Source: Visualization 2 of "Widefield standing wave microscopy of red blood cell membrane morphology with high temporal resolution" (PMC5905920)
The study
The authors put live mouse red blood cells, labelled with the fluorescent membrane dye DiI, on a mirror. LED light (550 nm) reflected from the mirror forms a standing wave, so the dye is excited only in evenly spaced planes (anti-nodes, about 0.2 µm apart). They film this by widefield microscopy and compute the surface shape.

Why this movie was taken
It is the 3D version of a raw movie of one cell, filmed at 30.30 Hz. It is a computed surface, not a direct image: the membrane closest to the mirror (bottom half of the cell), with heights interpolated between detected plane edges. Anti-nodal fluorescence intensities are mapped onto it, apparently as the grey-white shading; the blue-to-yellow colours appear to follow height, but the paper gives no colour key. Height above the mirror (0 to 0.6 µm) is strongly stretched relative to the lateral axes (-4 to 4 µm). A clock in seconds is printed; playback is 10 frames per second. Frames that failed reconstruction were removed, and some frames repeat.

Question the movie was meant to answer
Does the shape or position of the mirror-facing membrane change over about 33 s, and if so, where and how?

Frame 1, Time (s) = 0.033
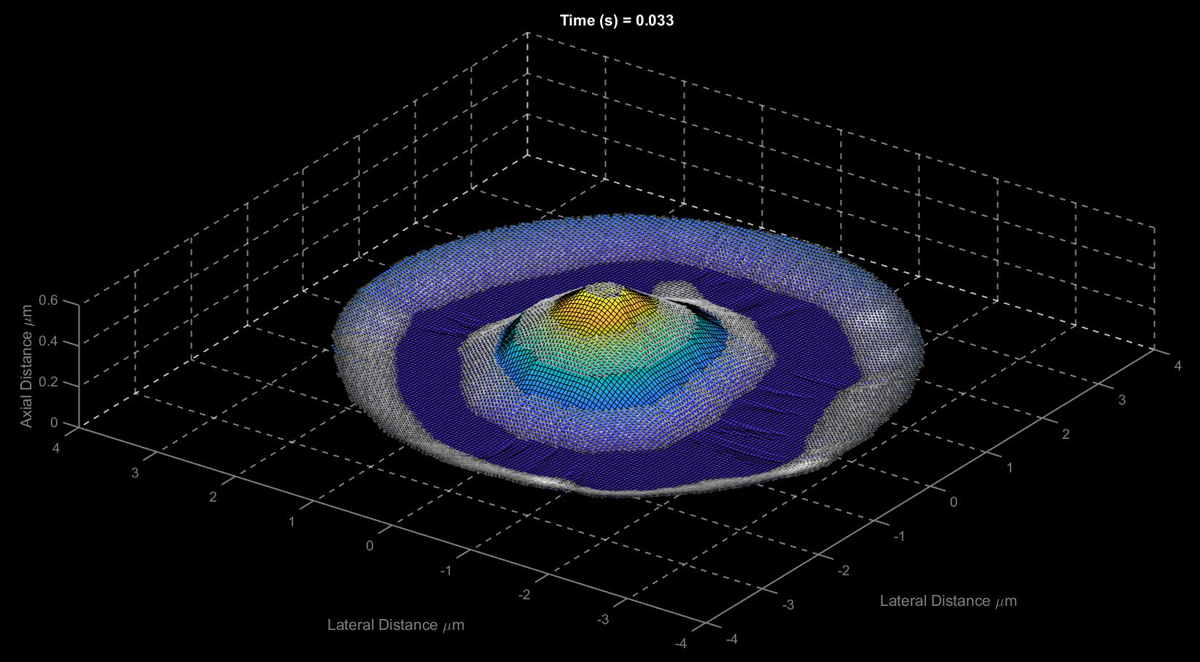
The system is the mirror-facing membrane of a live mouse red blood cell. This cell has no nucleus and no internal cytoskeleton spanning its interior. Its shape depends on a fluid lipid bilayer, which carries the DiI, pinned to an elastic spectrin-actin network through ankyrin-band 3 and protein 4.1 junctions. Surplus membrane area relative to volume makes the cell a biconcave disc that can fold through capillaries and spring back. In other red cell studies, this soft membrane flickers by tens of nanometres, driven by thermal motion and, more debatably, by ATP-dependent remodelling of the skeleton (disputed in PMC3416845). The experiment asks whether this underside changes shape or position over seconds.

At the start, the cell is a resting discocyte. The central dimple arches roughly half a micrometre off the mirror, a ring around it lies lowest, and the outer membrane curves up toward the cell's equator. The dome is really a shallow dish, because height is stretched. The cell is not perfectly symmetric. The dimple's base is angular, and one sector of the outer membrane has a notch with an inward bulge beside it. A small DiI patch beside the dimple looks separate, but the raw movie of this cell shows it is the tip of a spur continuous with the dimple's foot, probably a low membrane ridge reaching the first anti-node. The ring's flatness is partly interpolated, so it does not prove adhesion. One frame cannot show movement.

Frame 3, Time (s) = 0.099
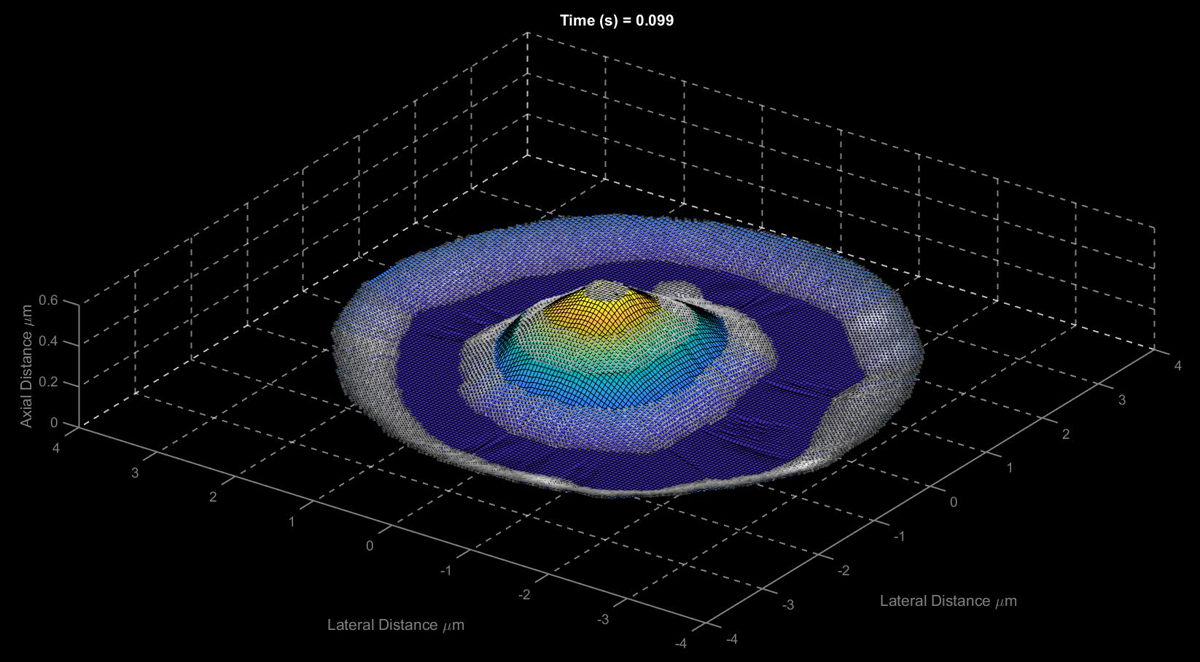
Over these 66 milliseconds the red cell holds its overall shape. The rim, the low ring and the small DiI patch beside the dimple all stay in place, so there is no sign of the cell sliding, tilting or changing its resting form. The clearest difference is at the dimple's summit, where the DiI-bright cap has grown by about half. The summit also brightens a little in the raw movie of this cell, so more membrane probably lies within the uppermost anti-node: the dimple's centre has risen slightly. The zone just below the summit also reaches further down one flank, and the dimple's base looks a little less angular.

These shifts would fit membrane flicker. Bilayer and spectrin network bend together, and the cytosol beneath must flow to let them move, so ripples of tens of nanometres can come and go within such an interval in other red cell studies. On this shallow dish, a small height change moves an anti-nodal edge sideways by several times as much. However, camera noise also moves the detected edges, and two time points cannot separate the two. A lasting shift in one direction would be needed to call it a shape change.

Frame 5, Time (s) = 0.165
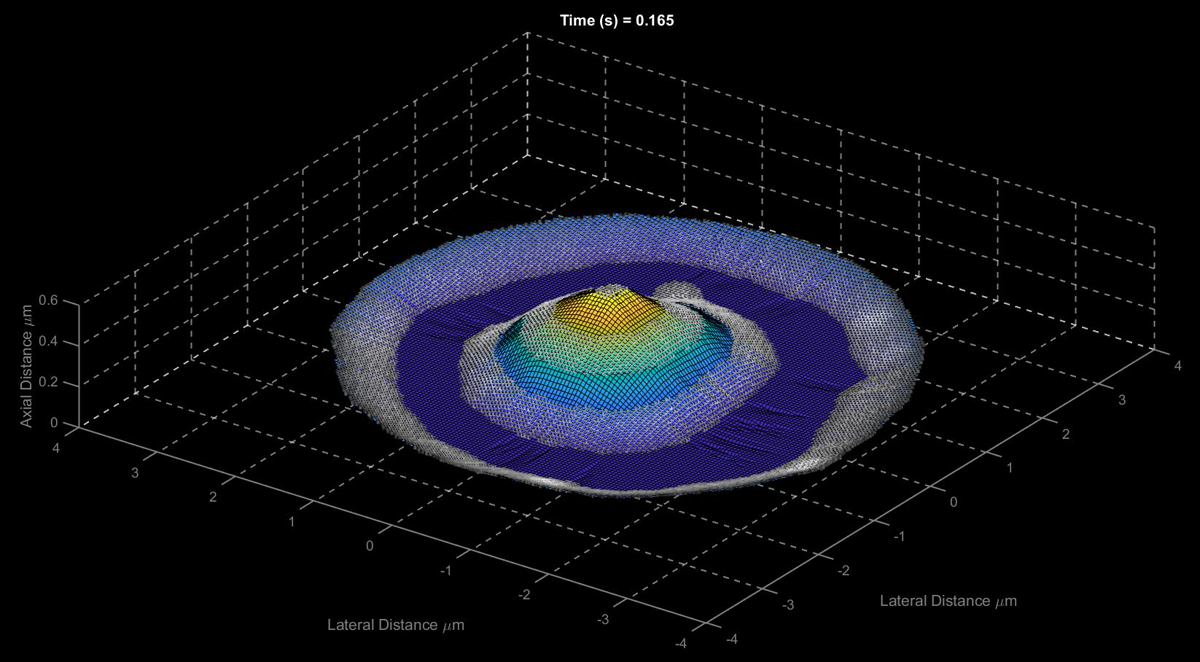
The red cell keeps its discocyte form, and the clearest difference is now at the top of the dimple. The DiI-bright cap at the summit has shrunk and the peak sits slightly lower, while the lower flanks, the outer membrane and the small DiI patch hardly move. If real, this means less membrane reaches the uppermost anti-node, so the dimple's centre has sagged slightly toward the mirror rather than the whole cell settling.

The dimple centre is a plausible place for such motion: it is nearly flat, so a nanometre-scale dip can noticeably shrink the cap. Bilayer and spectrin network would bend together there, with cytosol or the fluid beneath shifting to make room. The foot of the dimple also looks a little rounder and wider on one side, but this is small. A changed edge estimate could also shrink the cap and lower the computed peak, so this is compatible with flicker, not yet a lasting shape change.

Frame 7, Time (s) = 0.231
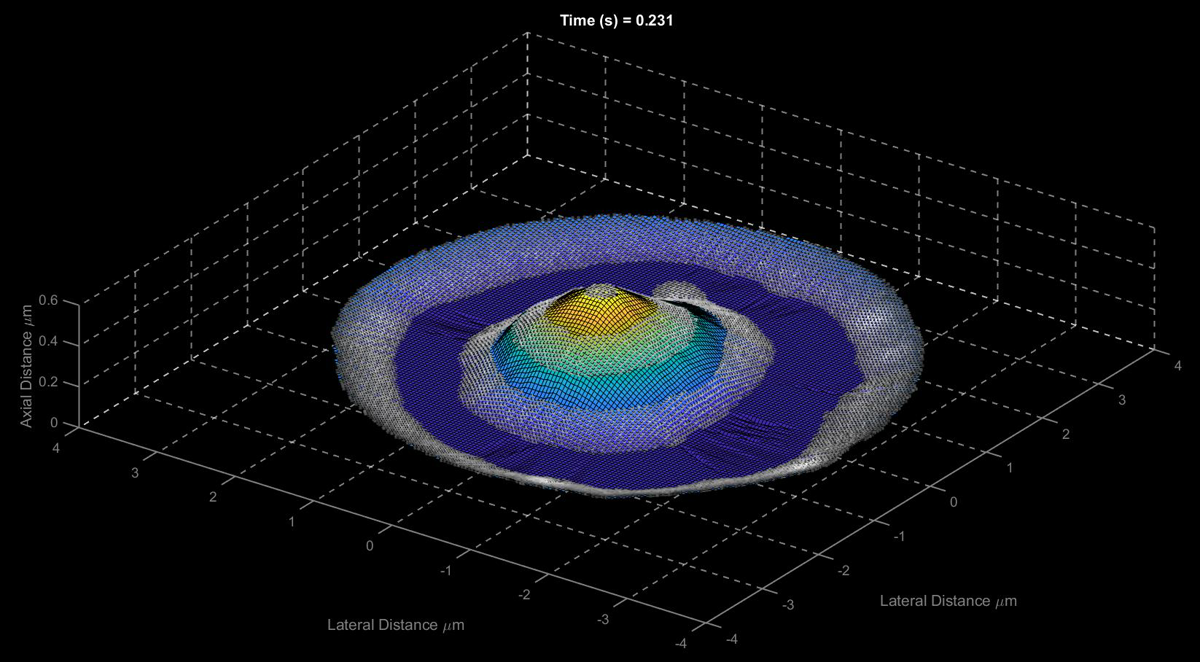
The red cell's dimple has shifted sideways while the rest of the cell stays put. The summit and upper flank lie roughly 0.05–0.07 µm farther from the small DiI patch, and the foot on the patch side has drawn inward slightly. In the raw movie of this cell the dimple's upper flank moves the same way by about 0.05 µm, while the inner border of the outer membrane does not move, so the whole cell has not slid. The summit cap has regrown a little from 66 milliseconds earlier, so the slight sag seen then has partly reversed.

The membrane need not flow sideways to do this. If one flank rises and the other sinks by perhaps 15–20 nm, the crest moves across, a size compatible with flicker in other red cell studies. The bilayer and spectrin network would bend together while cytosol and the fluid under the dimple redistribute.

The raw image moves too, so the reconstruction did not invent the step, but it is only about twice the error that camera noise gives in this position. One small step does not yet establish a lasting shape change.

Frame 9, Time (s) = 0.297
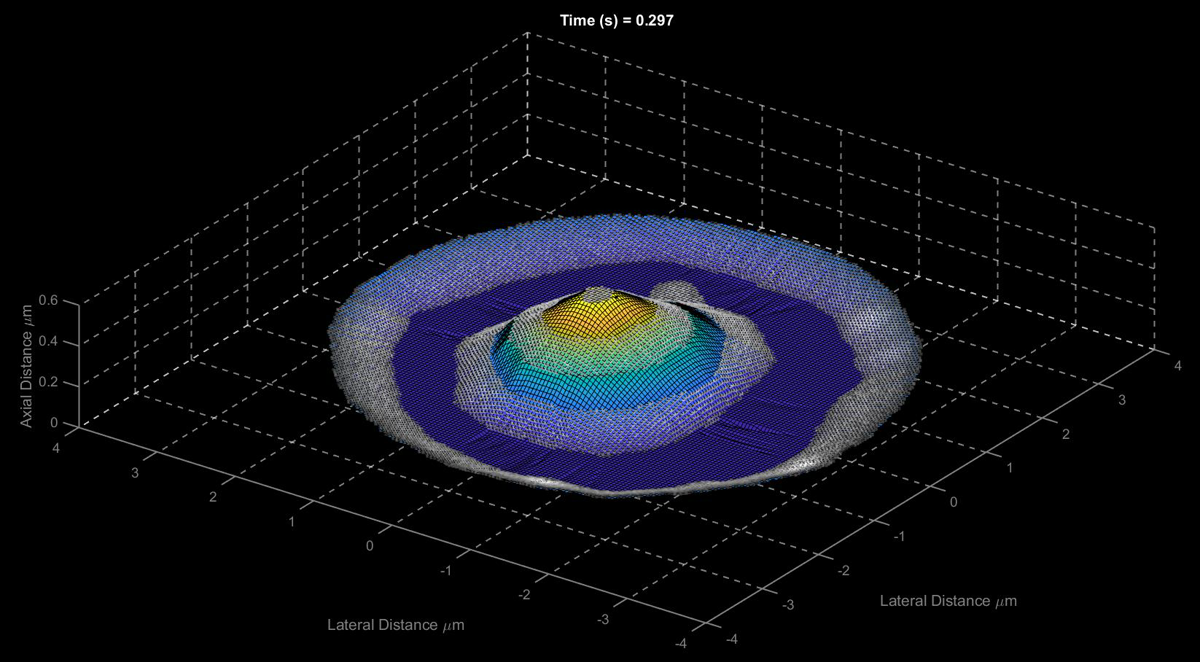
The red cell keeps its discocyte form, and the dimple roughly holds its last position relative to the small DiI patch. The summit cap stays about as small as before. The dimple's offset has not snapped back within 66 milliseconds, so the elastic bilayer-spectrin sheet and the fluid around it could be relaxing more slowly than this, although one interval cannot show that.

What differs now is shared: much of the outer membrane, the summit and the patch all sit roughly 0.03–0.05 µm further in about the same direction. Membrane bending in one place would not move all these parts together. In the raw movie of this cell the dimple and outer membrane are displaced in the same direction, so the shift is not invented by the reconstruction. A small displacement of the whole cell over the mirror, or a vibration of the stage or camera, would do it, and neither is a change of shape.

The dimple's foot does not simply follow. It pushes outward slightly on both sides and becomes more angular, which may be local flicker or edge error. None of this is yet a lasting change.

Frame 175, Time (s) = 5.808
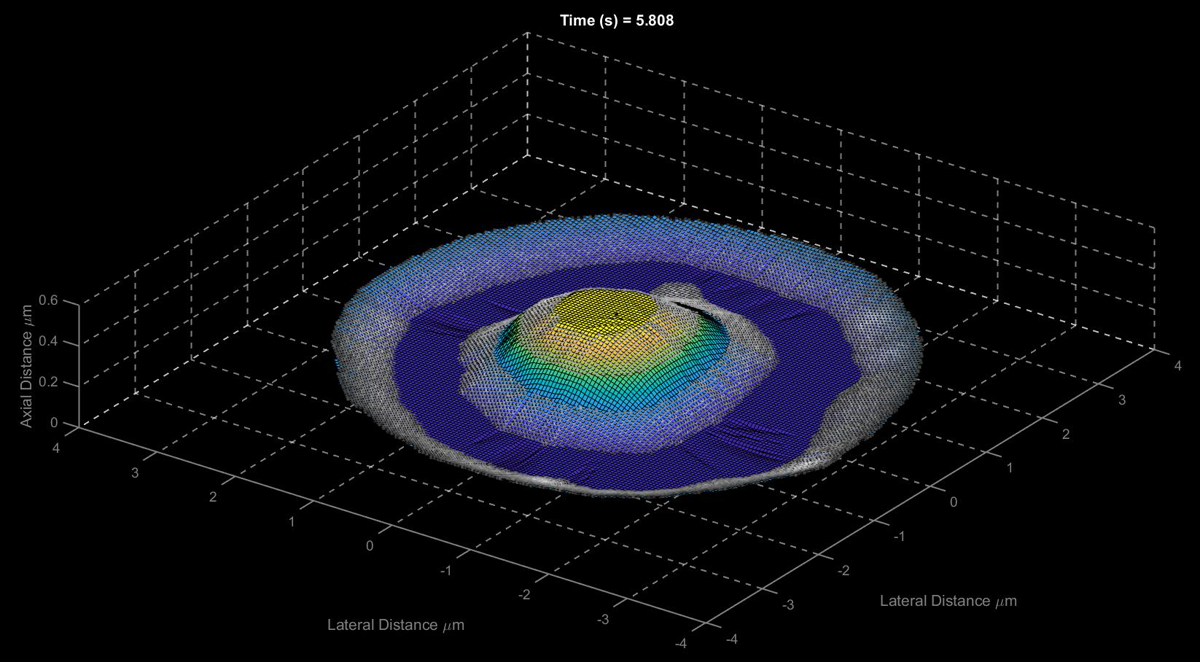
Over these 5.5 seconds the red cell keeps its resting discocyte form: outer membrane, low ring, dimple flanks and the small DiI patch persist with only slight offsets. The elastic spectrin network holding the bilayer is probably what keeps this shape, and nothing suggests progressive spreading or sliding.

The change is at the dimple's centre, and it has two speeds. Over seconds the summit wanes: in the raw movie of this cell, its DiI signal stands above the dark band around it by about 5% of the brightest ring at first, but only about 3% by now, and the summit cap shrinks with it. The centre has probably sagged slightly out of the uppermost anti-node. Then the cap switches off: it was still there 66 milliseconds earlier, and now a flat top ends the dome about 0.1 µm lower. Membrane barely touching the anti-node may have dipped just below it, and ordinary flicker could do that. The plateau itself is probably interpolation without a detected summit edge, so the true dip could be much smaller, and missed detection of a faint cap could produce it. The brighter flank shades largely reflect rescaling to a lower maximum.

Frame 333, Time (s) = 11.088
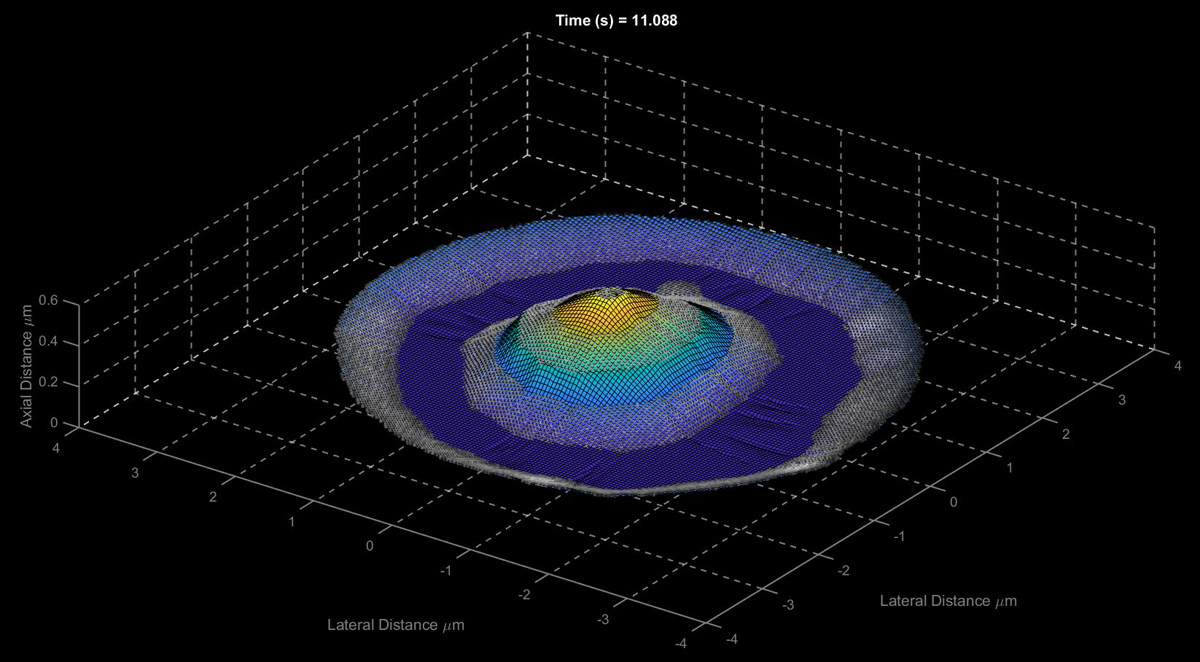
The red cell's dimple is domed again: the small DiI-bright summit cap is back, and the centre stands about 0.1 µm above the flat top seen at 5.8 s. The loss was brief and it recurred. The cap is back 66 milliseconds after 5.8 s, then drops out again near 6.3, 7.2 and 10.4 s, for about 0.1 s or less each time. It also halves and partly regrows within the last quarter second. The centre therefore probably hovers near the edge of the uppermost anti-node, where a small dip could switch the cap off and make the computed loss of height look larger than it was. Its DiI signal in the raw movie of this cell stays modest, mostly 3–4% of the brightest ring above the surrounding dark band. In other red cells the bending stiffness of the membrane mainly sets such flicker, with little part for shear of the skeleton (PMC3416845), while thermal motion, perhaps with ATP-dependent activity, keeps producing it. The returns do not rule out missed summit edges.

The outer membrane, low ring and small DiI patch keep their places to within slight offsets. The dimple's foot is somewhat less ragged on one side, no more than ordinary variation. After 11 s, the cell shows no sustained spreading, sliding or change of resting shape.

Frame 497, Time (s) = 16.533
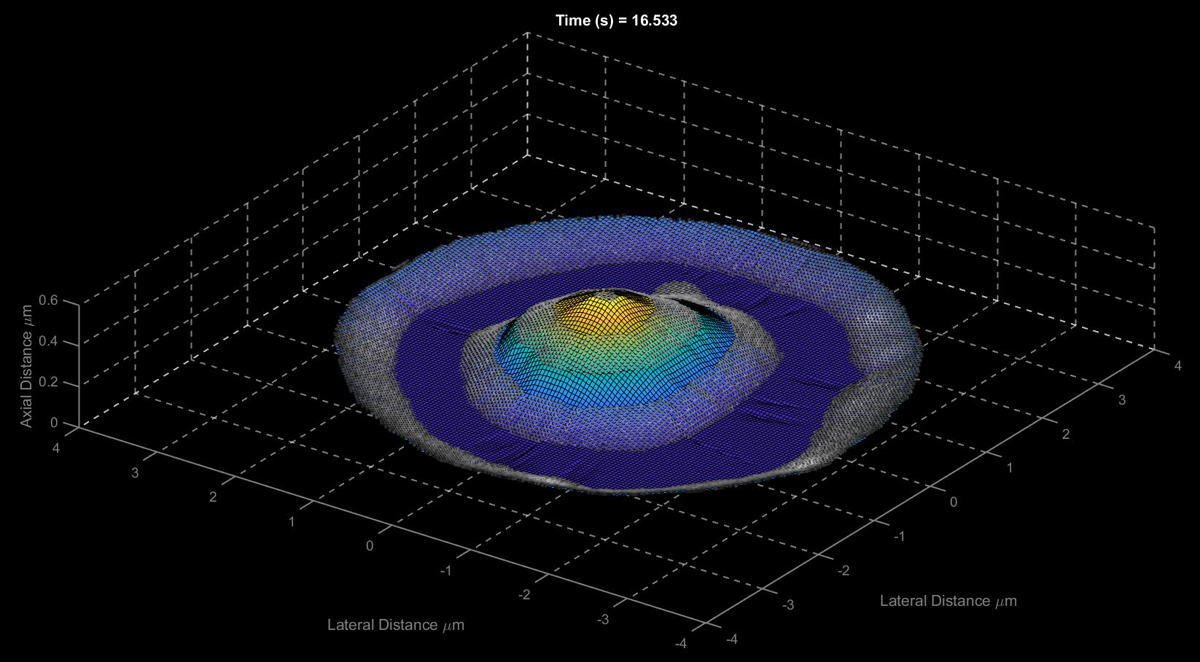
The red cell keeps its resting discocyte form for another 5.4 s. The dimple reaches about the same height, its foot and the small DiI patch stay in place, and the summit cap still varies in size over the last quarter second. This gives no sign of lasting flattening.

The change is again at the dimple's centre, and this time it recovers. The summit cap drops out briefly near 11.6, 12.1 and 13.0 s, while the summit's DiI signal in the raw movie of this cell is at a low of about 2% of the brightest ring above the surrounding dark band. The signal then climbs back to about 4.5% by 14–16 s, and no further dropout is seen in this interval. Bleaching only removes signal, so it cannot explain a recovery. The centre probably sank slightly and rose again over a few seconds, as slow bending of the whole dimple, with cytosol or the fluid beneath shifting to make room, could allow.

The sector of outer membrane with the notch and inward bulge looks as it did at the start, and the opposite rim hardly moves. It is a standing asymmetry, such as a slight tilt or a patch where the membrane rises nearer the cell's centre, though locally uneven DiI could give the same edge.

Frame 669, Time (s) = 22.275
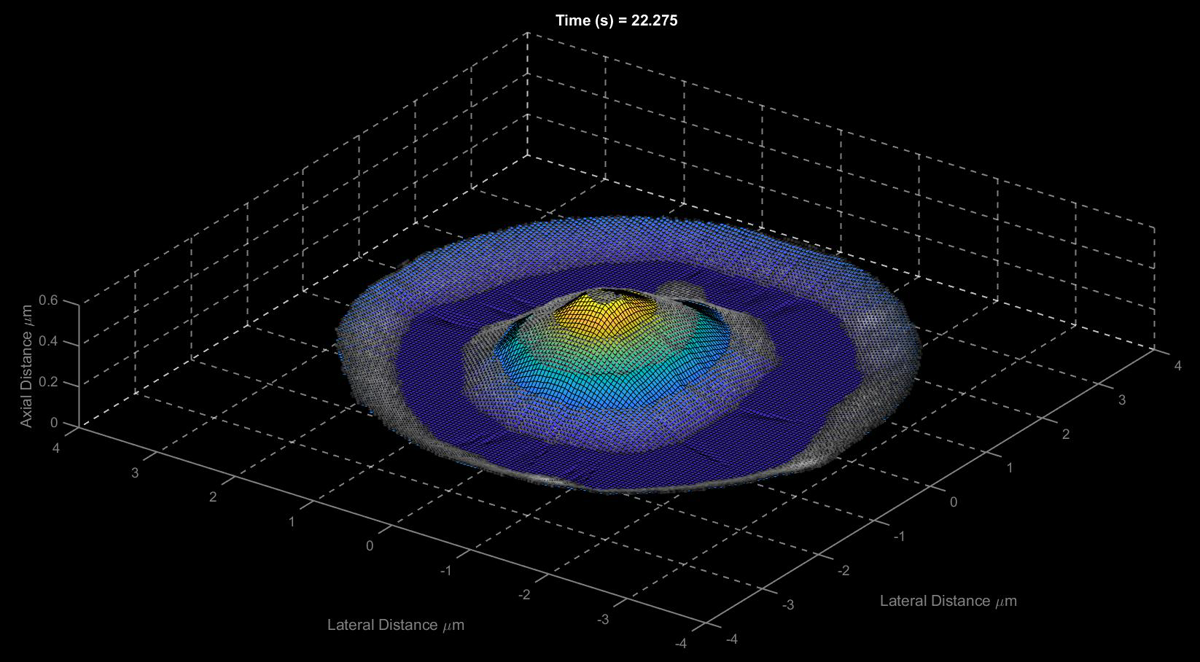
The red cell is still a resting discocyte after another 5.7 s. The dimple's height, low ring and outer membrane all hold, so the membrane is fluctuating around a stable form rather than spreading, sliding or flattening.

The scalloped sector of the outer membrane keeps its notch and inward bulge in nearly the same place, as it has from the start, so a passing bending wave cannot explain it. A small standing asymmetry fits, such as a slight local tilt or a patch where the spectrin-supported sheet rises sooner, though uneven DiI could give the same edge.

The dimple's centre stays relatively well placed in the uppermost anti-node. The summit's DiI signal in the raw movie of this cell holds near 3.5–4.5% of the brightest ring above the dark band until about 20 s, dips to about 3% near 21 s, and partly recovers. The only cap dropout seen in this interval, near 20.8 s, falls in that dip. This suggests a cap becomes easy to lose when the centre sits slightly lower. The cap still changes size and outline within a quarter second, and the dimple's foot is somewhat more angular. These quick changes fit local membrane flicker or edge-finding error, not a new resting shape.

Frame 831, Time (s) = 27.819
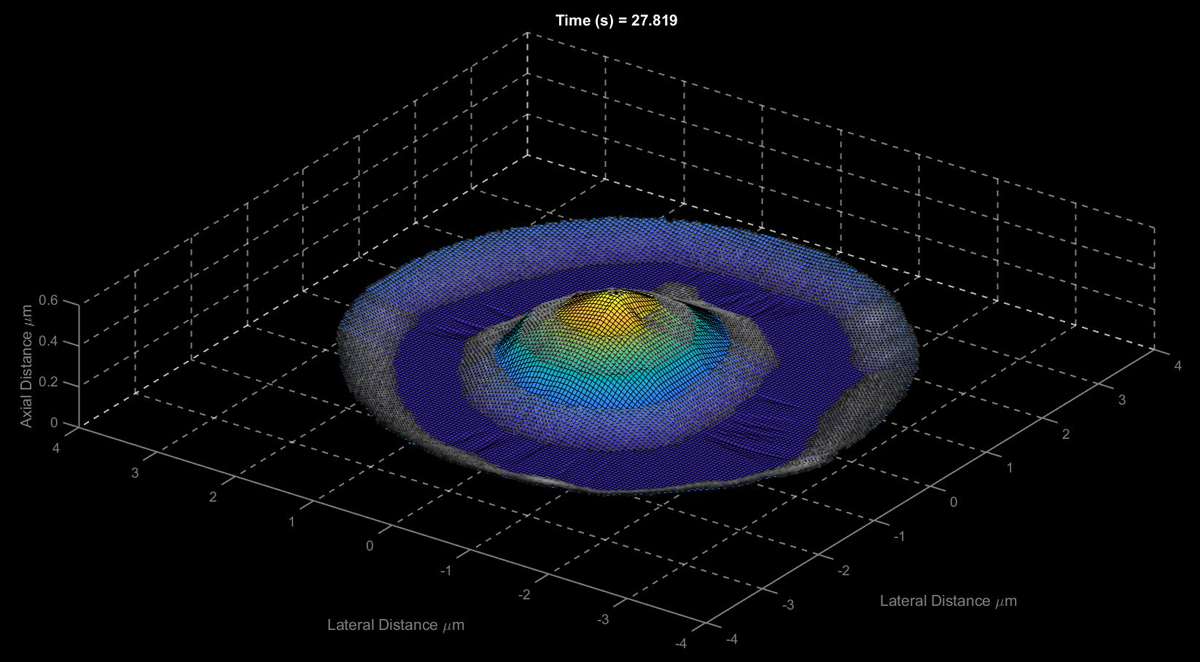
The red cell is still a resting discocyte after 5.5 s, with its low ring, outer membrane and small DiI patch in place and the dimple reaching about the same height. The DiI-bright summit cap is now only a speck, so the centre barely meets the uppermost anti-node. It has been so for most of this interval: in the raw movie of this cell the summit's signal has fallen to about 2.5% of the brightest ring above the dark band and stays there from about 23 s. Cap dropouts return with it, near 23.3 and 26.3 s and again about a quarter second ago, when the dome computed as flat-topped but had its cap back 66 milliseconds later.

The lower flank edges hardly moved through that last loss. A real 0.1 µm plunge and rebound would probably have pulled the adjoining bilayer and spectrin network with it, so a much smaller dip across the anti-node, or a missed edge, fits better. A slight slow sag of the centre would make both more likely, and so would fading DiI.

The scalloped outer sector remains and has not strengthened, which supports a standing asymmetry. The dimple's foot is somewhat rounder again, so its earlier angularity was not a lasting change.

